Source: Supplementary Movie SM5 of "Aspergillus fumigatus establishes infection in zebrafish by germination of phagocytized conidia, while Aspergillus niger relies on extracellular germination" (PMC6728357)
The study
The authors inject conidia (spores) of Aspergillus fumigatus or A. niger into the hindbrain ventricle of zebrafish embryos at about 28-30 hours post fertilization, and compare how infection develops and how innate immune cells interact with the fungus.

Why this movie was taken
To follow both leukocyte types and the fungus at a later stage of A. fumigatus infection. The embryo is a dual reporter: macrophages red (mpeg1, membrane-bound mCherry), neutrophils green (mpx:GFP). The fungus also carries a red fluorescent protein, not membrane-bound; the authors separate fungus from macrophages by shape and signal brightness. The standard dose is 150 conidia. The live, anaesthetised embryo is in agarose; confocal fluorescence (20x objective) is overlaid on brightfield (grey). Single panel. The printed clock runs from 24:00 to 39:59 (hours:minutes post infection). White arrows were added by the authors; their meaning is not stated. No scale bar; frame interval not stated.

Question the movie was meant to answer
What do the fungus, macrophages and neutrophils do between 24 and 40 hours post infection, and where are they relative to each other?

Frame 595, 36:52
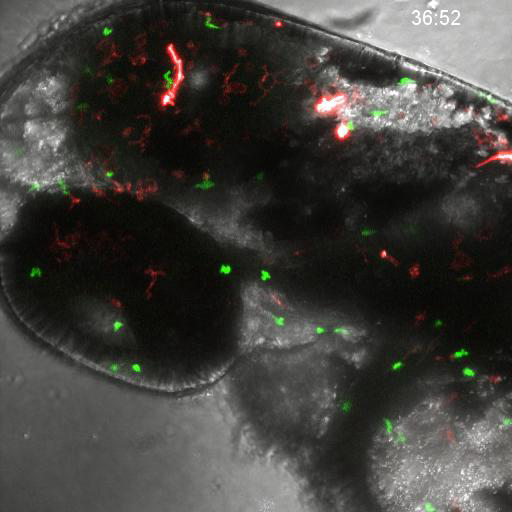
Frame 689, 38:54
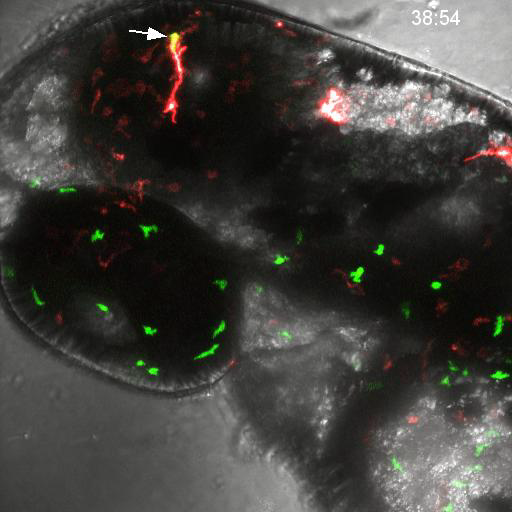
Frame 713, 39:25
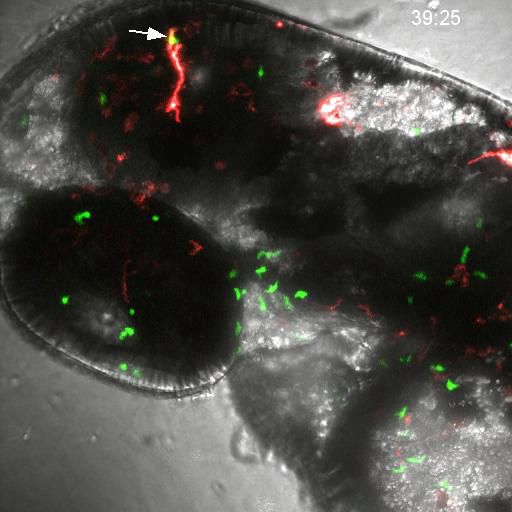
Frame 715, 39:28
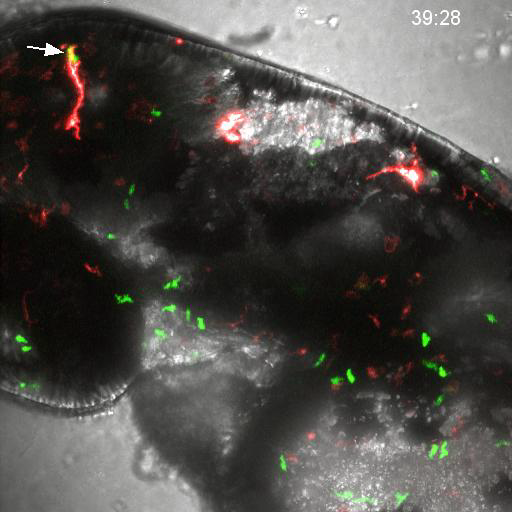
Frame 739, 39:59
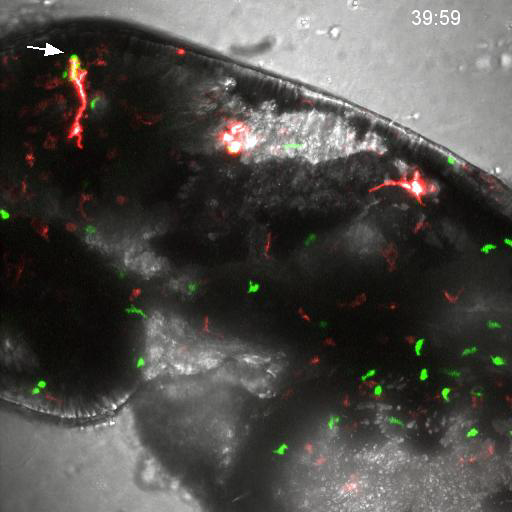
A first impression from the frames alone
One neutrophil, or a very small number, stays on the hyphal tip for about 100 minutes as extension stops. Seen: after about eight hours of contacts lasting minutes, mpx:GFP overlaps the tip continuously from about 38:20 to 39:59, and base-to-tip length does not increase after rapid growth. No swarm forms. Established: neutrophils can stall Aspergillus tips in vitro. Inference: a single cell may restrain a hypha too long to swallow. The nearby germ tube also slows and the tip lies close to the dorsal surface, so the cause is open.

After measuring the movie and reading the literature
Hypha stops growing when a neutrophil holds its tip
In one living zebrafish embryo, one fungal thread that was growing quickly stopped within minutes of a neutrophil settling on its tip and stayed stopped for the remaining 100 minutes, but the one other thread that could be followed slowed at about the same time without a neutrophil on its visible tip, so the cause is open.

What is missing comes first. Depth of contact and removal of the cell cannot be tested in this film, and the one control that could be run went against a simple reading. The posterior hypha, with no lasting neutrophil on its visible tip, slows at about the same time, from 9.8 to about 1.5 px/h, in a noisy track. So 1 of 1 held tip stops, and 1 of 1 unheld hypha slows.

The observation itself holds. The anterior hypha grows for about eight hours while neutrophils come and go: from 30:04 to 38:17 there are 14 tip contacts, none longer than two sampled frames, and growth continues. In the hour before 38:20 it lengthens at about 21 px/h. Then a neutrophil reaches and wraps the apex, and GFP stays there in 39 of 39 sampled frames, 99 minutes. Growth falls to 0.8 px/h (0 to 2.6). Two fits place the break at 38.23 and 38.38 h, either side of lasting contact at 38.34 h. Within the arrest the measured length wanders by a few px and falls at the end.

A side spur appears just behind the apex between frames 661 and 665 and does not visibly lengthen. It appears too fast for the measured growth rate, so the cell may have turned an existing bud into view. Red macrophage-like material later thickens around the tip, so the neutrophil may not act alone. The GFP-free channel shows no lasting loss of fungal signal, so killing is not shown.

SM2, with A. niger, offers a partial partner. A green cell stays near a short hypha's end for about 1.9 h; the distance to the base rises from 21 to 27 px, then falls, and new branches arise near the base. Growth before contact cannot be seen, so this supports long holding, not arrest.

The source's supplement reports a solitary neutrophil selectively at the growing tip at the end of SM5, but not the arrest, timing or spur. Its model figure speaks only of macrophages failing to stop growth. The nearest known work is in microchannels, where human neutrophils attach to A. fumigatus tips, slow them and provoke nearby branches within 5-25 minutes. What is added is one in vivo example.

Contact in time with arrest is seen; cause is inferred. I put phagocyte contact at about 0.5 and sufficiency of one neutrophil at about 0.3. Z-stacks, more held and unheld tips, and removing the cell would decide.

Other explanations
1. General late slowing of hyphae (embryo state, light dose, nutrients). For: 1 of 1 unheld hypha falls from 9.8 to about 1.5 px/h at the same time. Against: that track is noisy; leukocytes still move; the anterior break is sharp. 0.25.
2. The tip met a barrier or was about to stop, and the neutrophil came to a stopping tip. For: tip near the dorsal surface; one fit breaks before lasting contact. Against: extent still rose through 655-661, and a visible gap to the surface remains. 0.15.
3. Macrophages alone stalled it. For: red signal thickens at the tip from about 671-691. Against: this follows the arrest, and macrophages lay near the hypha during hours of growth. 0.05.
4. Projection artefact: neutrophil at another depth, or growth turned along the optical axis. For: no z data. Against: 99 min of co-location through field shifts, GFP moulded along the tip. 0.05-0.1.
5. Bleed-through or arrow. Rejected: green absent at 659-661 with similar red; the arrow is separable white.

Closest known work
Nearest opened: PMC5261818. Human neutrophils in microchannels attach to A. fumigatus tips, reduce tip velocity in proportion to their number, and trigger branches mostly within 20-30 um and 5-25 min; mechanical impedance also induces branching. Same: tip contact, slowing, nearby branch. Differs: in vitro, human cells, and a branch usually escapes and grows on; here neither tip nor spur visibly extends for about 95 min. Left as new: one in vivo example with timing.
PMC6728357 (source, opened): solitary neutrophil on the tip, no arrest in the passages read.
PMC6091969 (opened by keyword, no match; abstract seen): zebrafish larvae, germination leads to neutrophil recruitment and killing.
PMC8053999 (abstract only): macrophages fold and damage Candida hyphae.
PMC10174577 and PMC10863406 (abstracts only): neutrophil killing of hyphae in zebrafish; macrophage inhibition of extracellular hyphal growth.

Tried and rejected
A first base-to-tip measure drifted because the base centroid moved. A first kink kymograph failed at frames 703-713; its fit (break 38.08 h, interval 37.6-39.5) is uninformative and not used. Template registration crashed once; the first posterior-tip track had segmentation dropouts and was replaced. Apparent dimming of the held tip was not sustained in the blue channel. Bleed-through and arrow artefacts rejected. SM12 gave no trackable single tip.

